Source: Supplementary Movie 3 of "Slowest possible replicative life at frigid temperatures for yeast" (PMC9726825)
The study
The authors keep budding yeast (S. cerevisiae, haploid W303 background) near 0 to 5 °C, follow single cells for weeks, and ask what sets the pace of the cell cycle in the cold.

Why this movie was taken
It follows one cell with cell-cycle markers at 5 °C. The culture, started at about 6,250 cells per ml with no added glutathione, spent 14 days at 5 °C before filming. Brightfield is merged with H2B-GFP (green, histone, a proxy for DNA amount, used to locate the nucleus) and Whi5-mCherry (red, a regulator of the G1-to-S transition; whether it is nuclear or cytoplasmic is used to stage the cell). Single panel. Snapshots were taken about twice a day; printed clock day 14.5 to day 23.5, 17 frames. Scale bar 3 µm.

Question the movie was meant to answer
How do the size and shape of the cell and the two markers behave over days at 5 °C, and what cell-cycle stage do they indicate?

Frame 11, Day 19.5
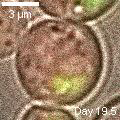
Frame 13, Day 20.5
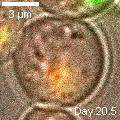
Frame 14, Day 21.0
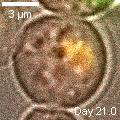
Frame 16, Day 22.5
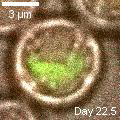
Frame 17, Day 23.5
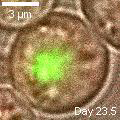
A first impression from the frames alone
Possible failed nuclear division followed by a second replication. Seen: Whi5 is out of the nucleus at Day 21.5, partly overlaps a two-lobed chromatin crescent nearly 5 µm long at Day 22.5, and is out again at Day 23.5. By then the chromatin is one compact mass with roughly three times the summed G1 H2B-GFP signal. No clear bud or second nucleus appears. Known: one replication can at most double the DNA, and Whi5 re-enters the nucleus when mitotic Cdk activity falls. Inference: the cell may have attempted anaphase, or left mitosis without separating its chromatin, and then passed Start again, heading above 2C. This one history would link the partial Whi5 return, the crescent that became one mass, and the excess histone signal. Missing frames, the focus change and the uncertain identity after the cluster turned keep confidence low.

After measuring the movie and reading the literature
Cold yeast nucleus brightens past doubling without dividing
In the last two frames of a 5 °C yeast movie, one cell shows a single nucleus whose histone signal climbs to over twice its own earlier pre-division level instead of falling; this is one cell, and whether it means extra DNA after a failed division, or only a brighter image, cannot be decided from the movie.

What is missing comes first: there is no DNA stain, raw z-stack or spindle marker, and Days 22.0 and 23.0 are absent. This is one cell, and the cause is untested.

The cell divided twice at 5 °C before these frames. Both times its histone signal fell as Whi5 came back (50 to 22 and 50 to 31 thousand display units). In the third cycle Whi5 is out by Day 21.5 with the usual pre-division signal, 51. The signal then reads 83 at Day 22.5 and 118 at Day 23.5, in one nucleus with no visible bud. The last value is 2.4 to 3.0 times the pre-division level, depending on method.

Is it real? Nuclear peak and half-maximum area both grow, the extracellular background hardly moves, and Movie 4 is flat on the same days. The neighbours' contact pattern matches frame 17 after a 38° turn in five of five comparisons, and size is continuous. Against this, a Movie 5 nucleus drops about five-fold and partly recovers between frames while staying in G1, and Movie 4 jumps 1.5-fold between its first two frames without dividing. Imaging can therefore move this measure a lot. I put a real excess in this cell at about 58%.

Whi5 is partly nuclear at Day 22.5, above bleed-through, and out again at Day 23.5; frame 1 shows a similar partial level. The crescent has a shoulder, not two clear lobes, and G1 nuclei also stretch to about 4 µm, so it is not evidence of anaphase.

Failed division and a second Start fit the Whi5 dip and the missing fall. They fit the timing badly: at Day 22.5 the signal is already 1.65 to 2 times pre-division, where about 1 is expected. The rise looks steady. I give extra DNA by any route 38%, that exact history 20%.

The paper's caption has the cell out of G1 from Day 21.5; Fig 4a stops there at 2n. Nine other plotted traces stay at or below about 2.3n. The nearest known result is cold tubulin mutants with two nuclei in the mother or raised ploidy; ageing mothers missegregate chromatin and drug-treated Candida becomes tetraploid. What would be new is one cell without a tubulin mutation near 5 °C. Hourly z-stacks with a DNA dye and spindle-pole marker would decide it.

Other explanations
1. Optical or display effect (4 µm z-range in an 8 µm cell, plate moved, cell turned 38°): about 26%. For: frame 16 defocus; Movie 5 frames 6-7 and Movie 4 frames 1-2 swings; clipping. Against: two successive rises; peak and half-maximum area both grow; extracellular background stable; Movie 4 flat on those days.
2. H2B-GFP rising without DNA: about 20%. For: cytoplasmic green rises 25 to 35; frame 14 rises before Whi5 leaves; a G1 cell reads about 1.7n in Fig 4b. Against: Htb2 normally tracks DNA; plotted arrested and dying cells do not rise.
3. Different cell, or a neighbour's nucleus projected over this one: about 13%. For: untracked days, weak frame-16 match. Against: 38° match in 5 of 5, continuous size.
4. One long over-replicating S phase, no mitotic exit: about 18% (inside the 38%). For: steady slope. Against: partial Whi5 return.
5. Ordinary S/G2 with hidden bud alone: about 3%; likely if rival 1 or 2 is true.

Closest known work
Nearest: PMC2958848 (opened, passages): S. cerevisiae beta-tubulin mutants at 10 °C show two nuclei in the mother, and polyploid cells when kar9 or dyn1 is also deleted; tub2-429 arrests with undivided nuclei at 12 °C. Same: cold, failed nuclear division, extra ploidy. Differs: mutants, fixed, large-budded. Left as new, if real: one non-mutant-tubulin cell near 5 °C, live, after two normal divisions.
PMC9726825 (opened, source): same cell; third G1 exit reported, plot stops at 2n.
PMC6850777 (opened, passages): tagged Htb2 in ageing S. cerevisiae; chromatin missegregated to the daughter and often returned. Differs: normal conditions, bud present; no rise beyond 2C in passages read.
PMC3958355 (opened, passages): C. albicans in fluconazole; nuclear cycle before budding, 'mitotic collapse' to tetraploid nuclei. Differs: drug, species; trimeras not seen in S. cerevisiae.
PMC10608138 (opened, passages): Htb2-GFP tracks DNA by cytometry; not tested in the cold.
PMC8496219 (not opened, abstract): autodiploidization in BY4741 and W303.

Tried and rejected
Run-wide gain change: not seen in Movie 4. Neighbour nuclei as in-frame control: none in frames 15-17, so a gain change in this field alone is untested. Two lobes by column profile: no clear dip. Bleed-through as sole source of frame-16 red: slope above Whi5-out range; frame 17 within it. Direct brightfield match of frame 16: peak near 350° may reflect the fixed scale bar and text; texture match gave 30° for frame 16 and 36° for frame 17, but 16 to 17 gave 308°, so frame 16 stays unresolved. Threshold 60 unstable, not used. Movies 1, 2 and 6 unopened: captions describe no H2B channel.

